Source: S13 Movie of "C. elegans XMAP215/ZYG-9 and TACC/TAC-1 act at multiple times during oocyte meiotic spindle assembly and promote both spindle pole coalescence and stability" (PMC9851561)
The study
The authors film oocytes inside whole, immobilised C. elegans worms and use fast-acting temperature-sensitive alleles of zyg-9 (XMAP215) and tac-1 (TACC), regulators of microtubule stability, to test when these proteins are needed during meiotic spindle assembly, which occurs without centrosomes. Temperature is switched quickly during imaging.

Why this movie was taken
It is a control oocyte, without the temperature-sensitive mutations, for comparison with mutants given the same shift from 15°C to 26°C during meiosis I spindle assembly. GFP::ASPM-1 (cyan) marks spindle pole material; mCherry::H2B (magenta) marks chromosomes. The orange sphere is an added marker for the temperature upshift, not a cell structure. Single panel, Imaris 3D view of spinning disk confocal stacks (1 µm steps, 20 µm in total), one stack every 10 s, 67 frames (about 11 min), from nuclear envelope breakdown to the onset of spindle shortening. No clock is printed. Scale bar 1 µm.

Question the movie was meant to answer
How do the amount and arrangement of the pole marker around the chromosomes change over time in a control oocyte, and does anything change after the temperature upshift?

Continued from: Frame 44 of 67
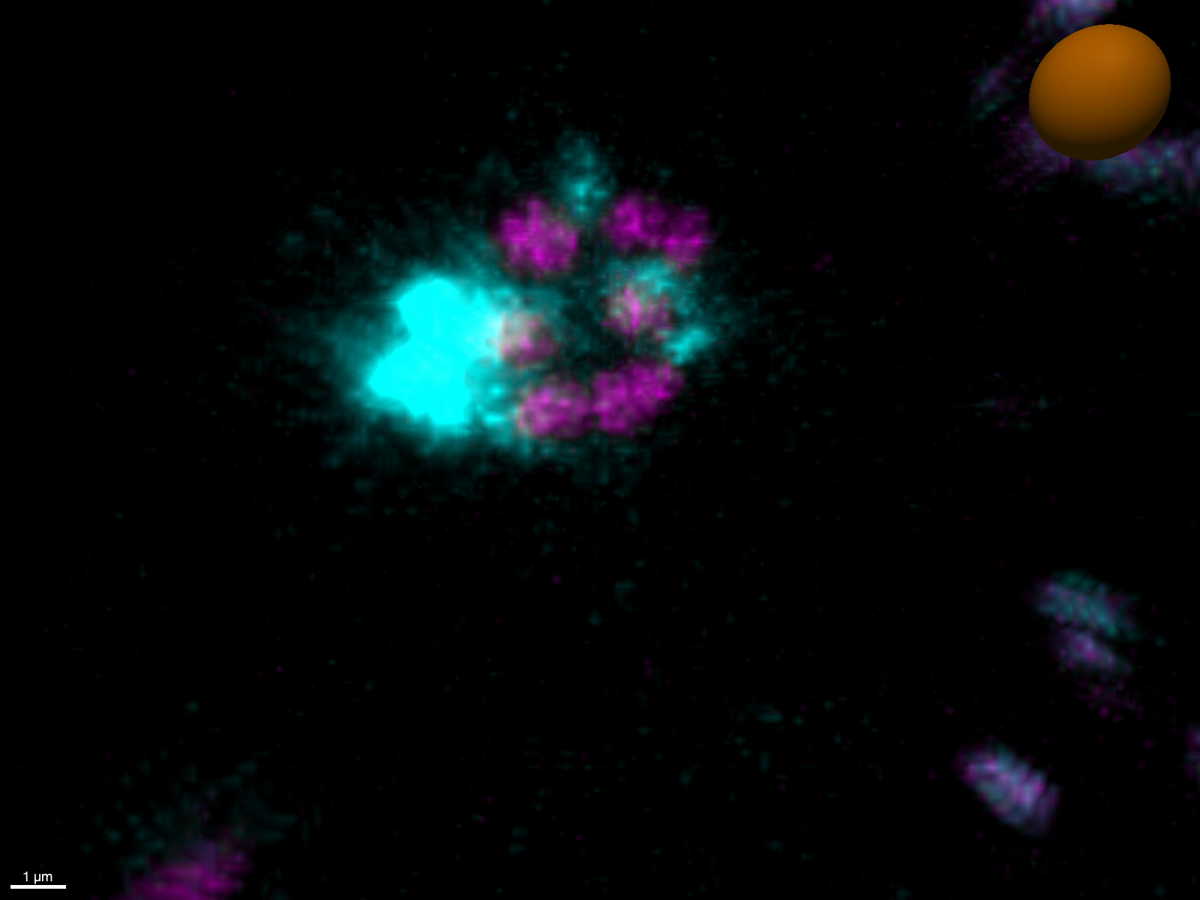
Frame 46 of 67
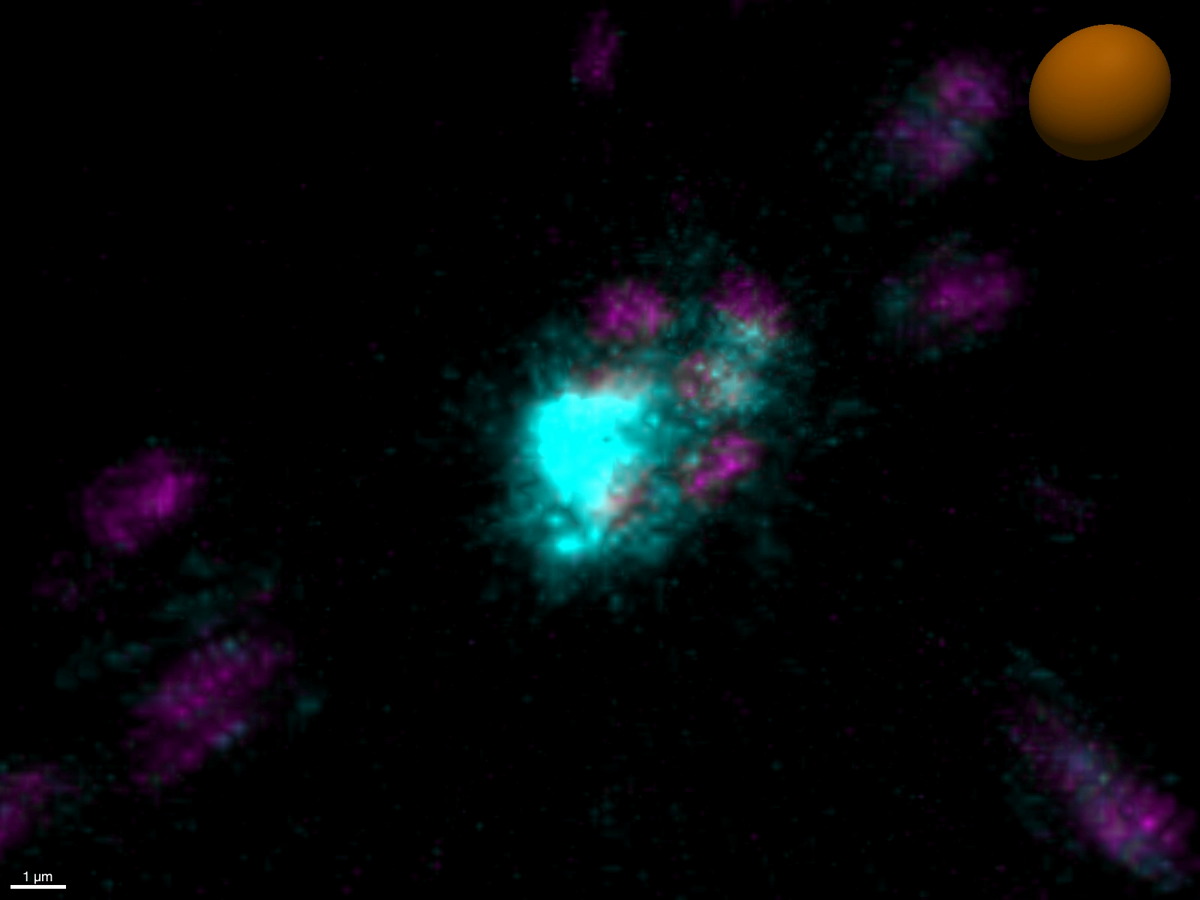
The oocyte is being moved and its spindle probably turned, likely as ovulation proceeds, so much of this interval's change may not be assembly. The spindle shifts about 3 µm, nearly all in the last 10 s, while more of the possible sperm nuclei appear on several sides, as expected if the oocyte is entering the spermatheca.

Pole material still coheres through this. In the first 10 s the dominant pole stretches along the side of the bivalents, and the two weak opposite patches give way to one focus, so that pole's earlier break-up was brief. By 20 s the dominant pole is compact again, with a small ASPM-1 satellite, while the opposite focus turns diffuse. The nearest bivalents now overlap the dominant pole and pole separation drops to about 3 µm, which fits tilting toward an end-on view better than shortening.

Just over 4 min after the upshift, the large pole persists, and no plate is visible.

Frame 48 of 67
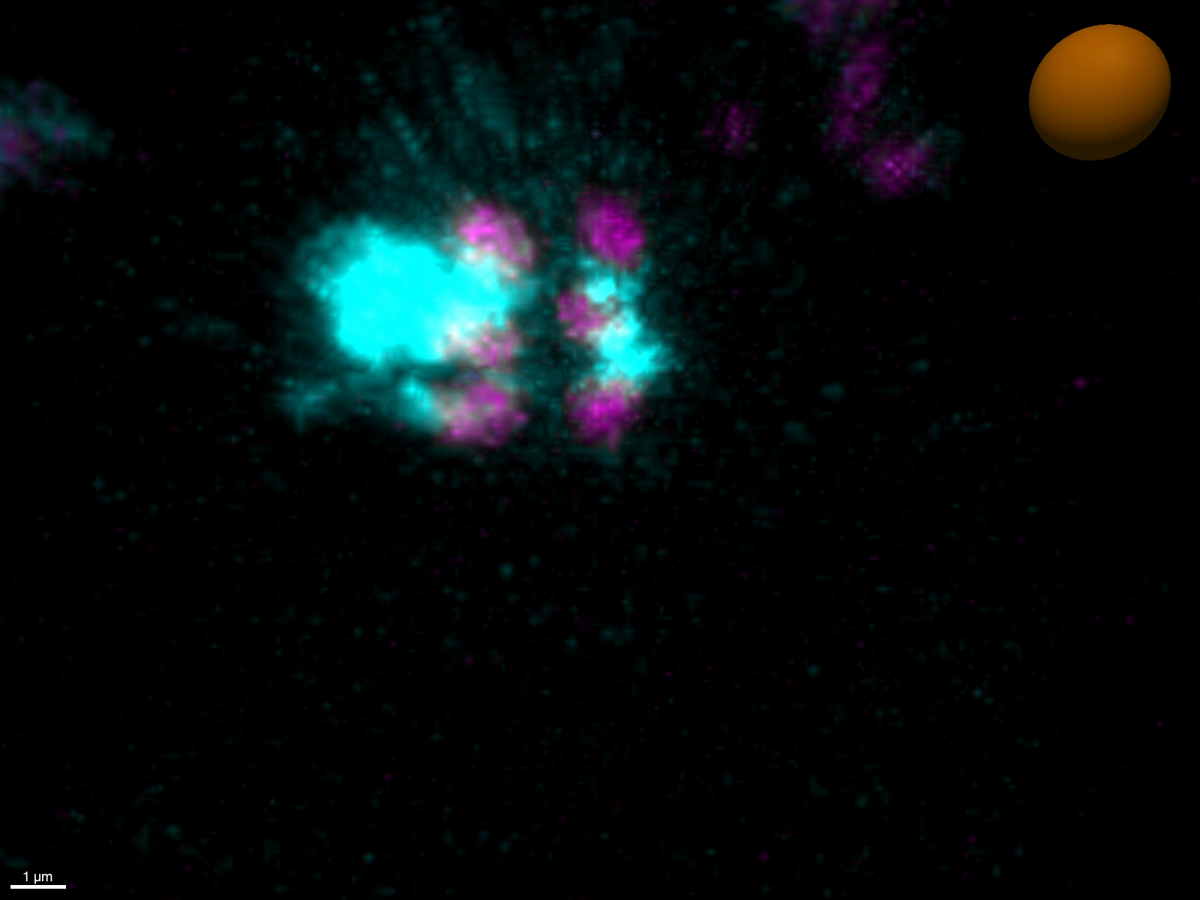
The oocyte now shows both poles clearly, and the weaker one, recently diffuse, is a real accumulation facing the dominant pole. For the first 10 s its ASPM-1 stays hazy among the bivalents; in the next 10 s it appears as bright, joined foci, while the dominant pole looks larger, with a small arm beside it. Minus-end clustering may contribute, but the spindle jumps almost 5 µm and turns in that step, so a new angle or depth could explain much of the brightening.

About a dozen possible sperm nuclei surround the spindle midway, then only a few remain at the edge, which strengthens the ovulation reading. Pole separation returns to about 4 µm, so the earlier 3 µm was probably tilt.

The bivalents form two sets of three across an ASPM-1-poor gap. Six bodies match six whole bivalents, so this is not anaphase, but incomplete congression. About 4.5 min after the upshift, bipolarity persists but remains unequal.

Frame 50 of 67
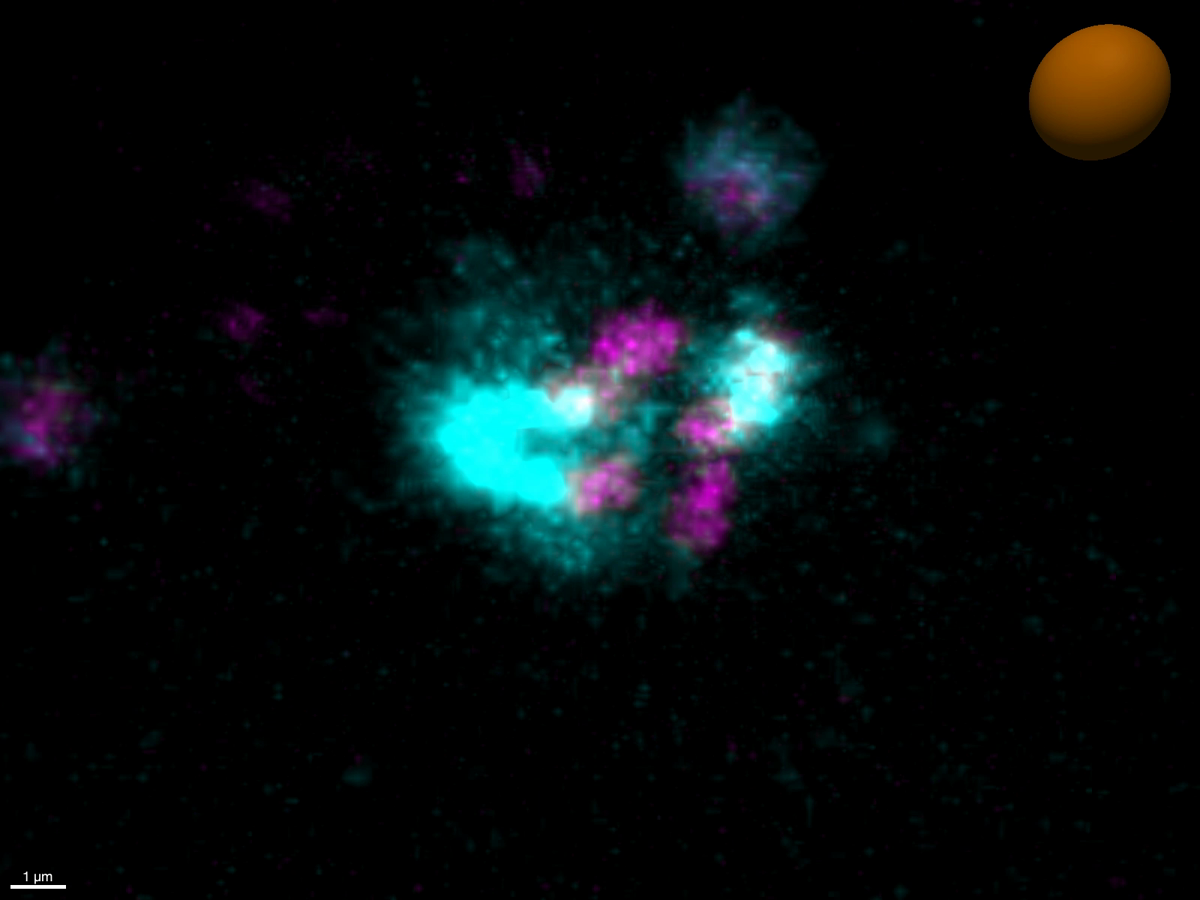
The spindle now holds its two-pole layout while the pole material at each end rearranges, so the weaker pole's brightening last time was not only a lucky angle. For the first 10 s, the bivalents keep two rows of three across an ASPM-1-poor gap, and the dominant pole's small side arm dissolves into haze. The weaker pole loosens into a cap over the middle bivalent of its row.

By 20 s that cap is compact again, though still smaller, while the dominant pole opens into a horseshoe whose prongs reach the two nearest bivalents. The prongs probably mark minus-end bundles beside those chromosomes, not yet focused into one point. However, the spindle shifts almost 2 µm and its axis swings in the same step, so turning may expose a hollow already there.

The poles lie about 5 µm apart, with only faint ASPM-1 between the bivalents. No plate has formed. Almost 5 min after the upshift, heat has not broken bipolarity.

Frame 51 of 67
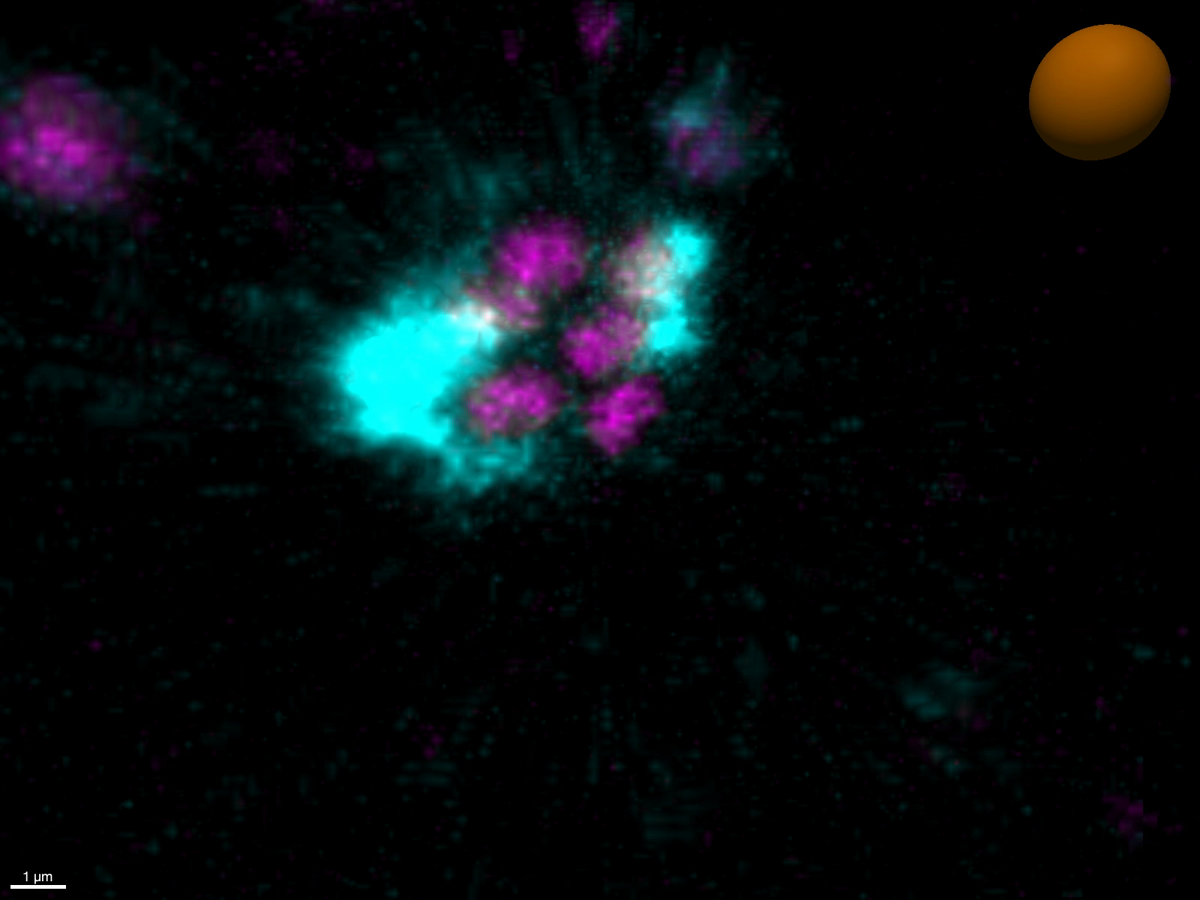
The oocyte fills in its dominant pole while the weaker pole stays divided, so the two ends are still focusing unevenly. Over 10 s, the ASPM-1 horseshoe becomes a nearly solid mass: its lower prong is gone as a separate arm, and a short upper one still reaches the nearest bivalent. Minus-end bundles may have been drawn together, but the spindle shifts almost 2 µm again, so a small turn could also hide the hollow. The prongs are therefore weak evidence for two separate bundles.

The opposite cap now resolves into two small foci joined by a thin strip, beside the upper and middle bivalents of its row. It may have loosened, or already been two foci overlapping in the view.

Pole separation stays near 5 µm, so shortening has not begun. ASPM-1 between the bivalent rows is fainter, consistent with continued poleward clearing. All six bivalents remain in two rows of three, without a plate, about 5 min after the upshift.

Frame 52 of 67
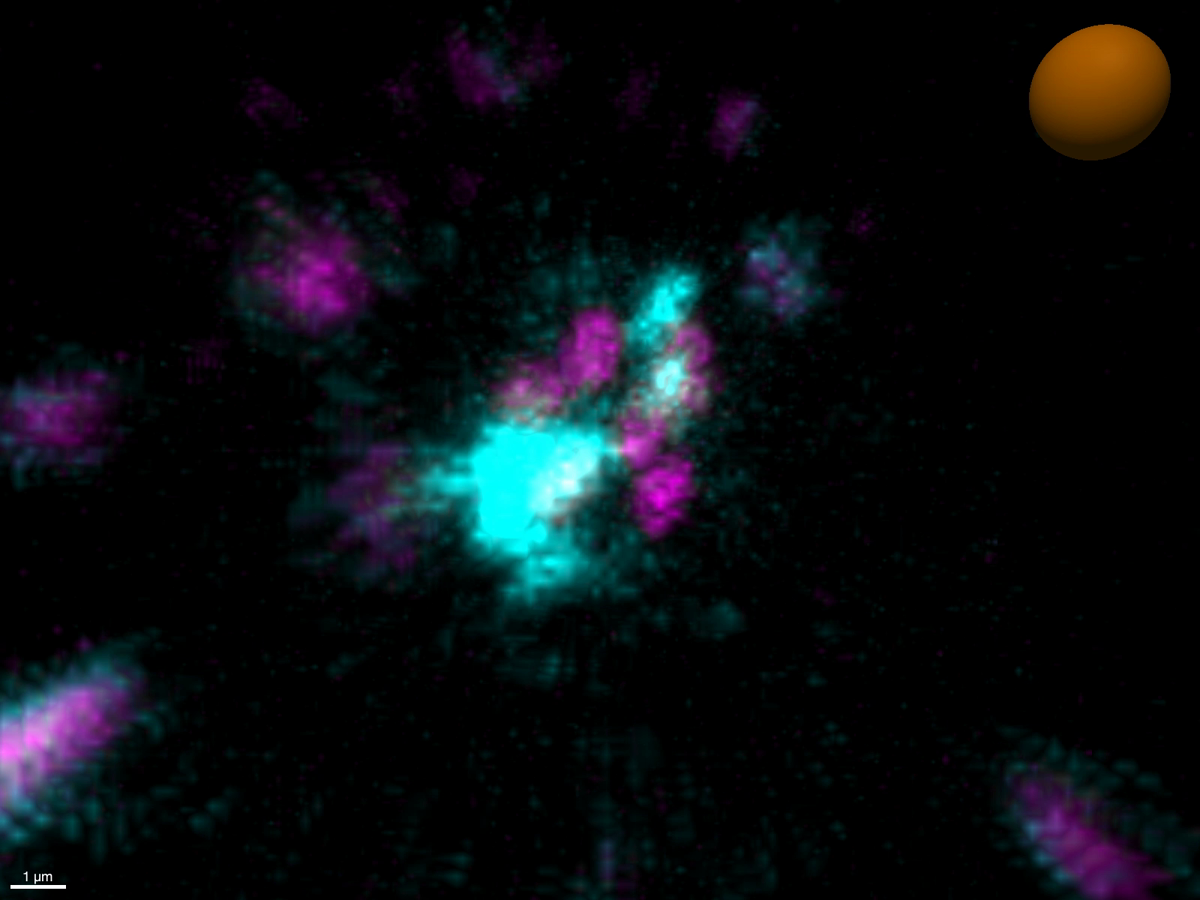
The oocyte is again being moved, and its spindle tips in the view, so most of this 10 s change is probably not pole remodelling. The spindle shifts nearly 3 µm as several more possible sperm nuclei come into view around it, consistent with continuing ovulation movement. The lower bivalent nearest the dominant pole now overlaps its ASPM-1 mass, and apparent pole separation falls from about 5 to 3.5 µm. All of this fits tilting better than shortening.

The weaker pole's two foci stay about 1.4 µm apart, but the strip joining them fades; one overlaps the upper bivalent of its row and the other projects beyond it. Their persistence through the turn suggests two real minus-end clusters not yet merged, rather than a fold in one cap. The dominant pole stays massive, with short arms extending outward.

In the H2B signal alone, all six bivalents remain distinct, including the one covered by the dominant pole, so none has been lost or split and they still form two loose rows. Just over 5 min after the upshift, heat has still not dispersed the poles.

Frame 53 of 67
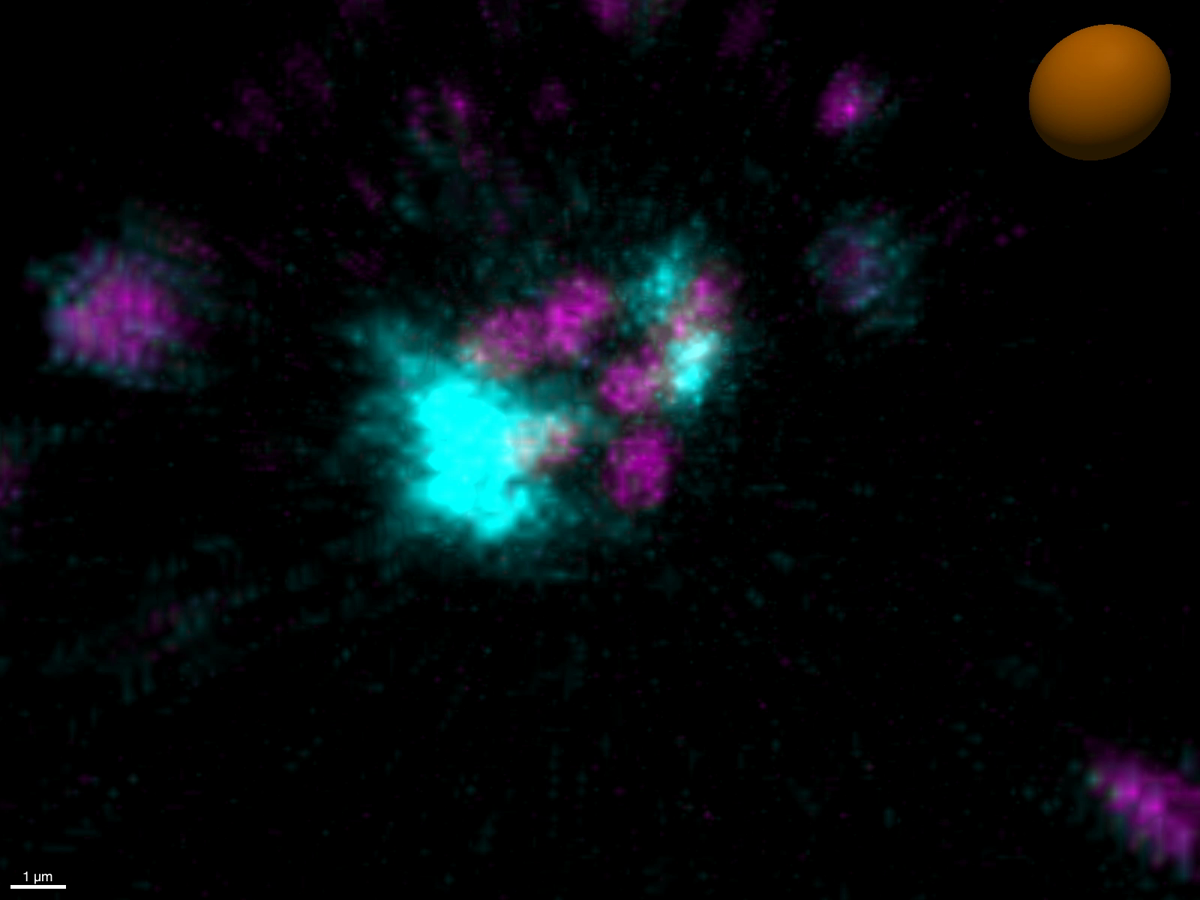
The spindle tips back into a flatter view, so the last interval's apparent shortening was mostly tilt. Over 10 s, pole separation recovers from about 3.5 to 4.5 µm, and the lower bivalent nearest the dominant pole emerges from the ASPM-1 mass. All six bivalents remain distinct, still around an ASPM-1-poor centre, without a plate.

The weaker pole's two foci remain about 1.5 µm apart but become unequal: the outer one fades into a haze, while the inner one now sits just outside the bivalents, between the upper and middle ones of its row. Minus ends may be shifting toward one focus, but one step during a turn cannot separate that from a change in depth.

The dominant pole's outward and lower arms are no longer distinct, and a fainter arm now reaches past the upper bivalents. Such short-lived arms probably mark loosely focused minus-end bundles. Almost 5.5 min after the upshift, bipolarity persists, still unequal.

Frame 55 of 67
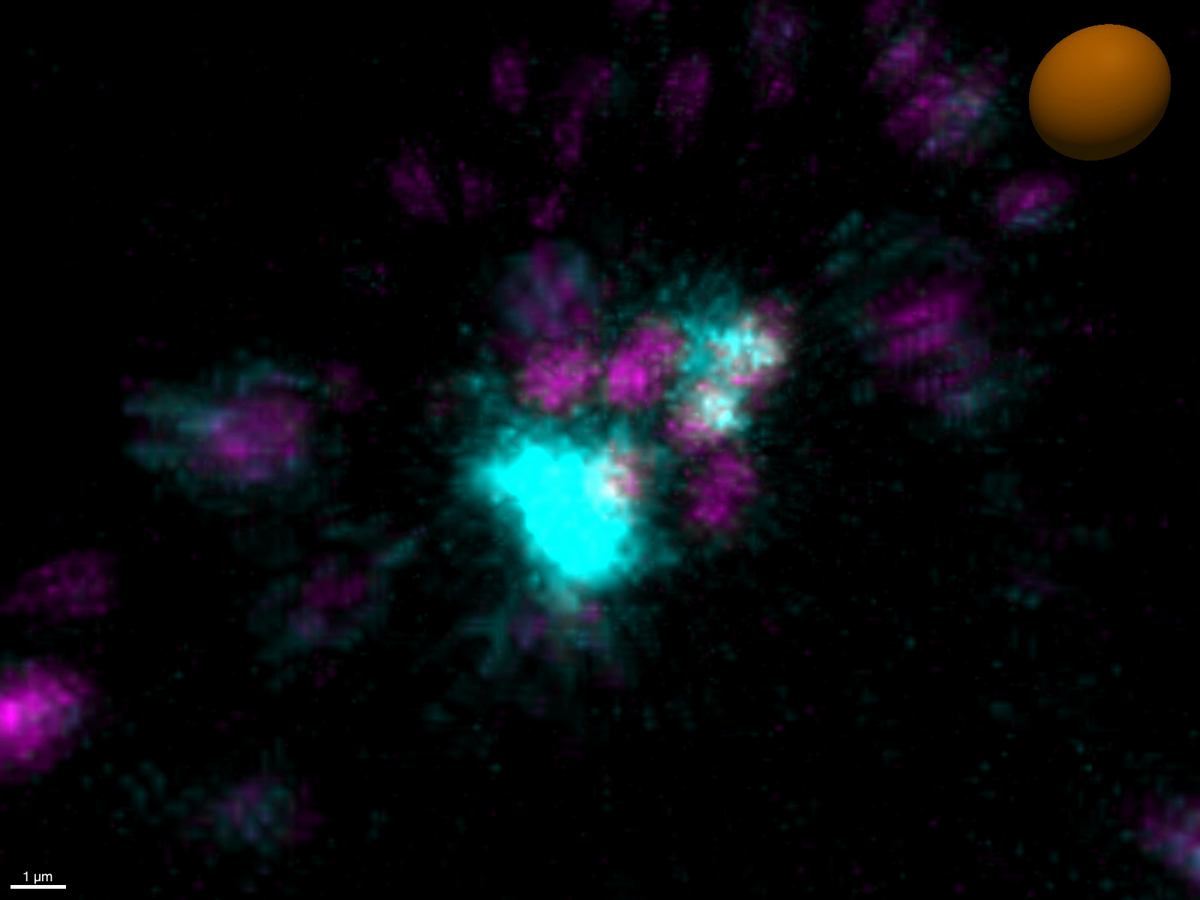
The oocyte keeps tightening its dominant pole while the weaker pole remains unsettled. Within 10 s, the broad ASPM-1 halo and the arm past the upper bivalents largely disappear, leaving a dense two-lobed mass that by 20 s fills into a wedge against its nearest bivalent. Loosely bundled minus ends were probably drawn into the core, although the spindle shifts about 2 µm and a small turn could contribute.

The weaker pole's two foci first appear joined, then separate again, now about 1.2 µm apart and overlapping the upper and middle bivalents of their row. The earlier hint that one focus was taking over was therefore not sustained.

More possible sperm nuclei sweep past. Those overlapping the upper bivalents and lying below the dominant pole carry both signals, so they should not be mistaken for extra chromosomes or pole arms. Pole separation stays near 4 µm and no plate has formed, almost 6 min after the upshift.

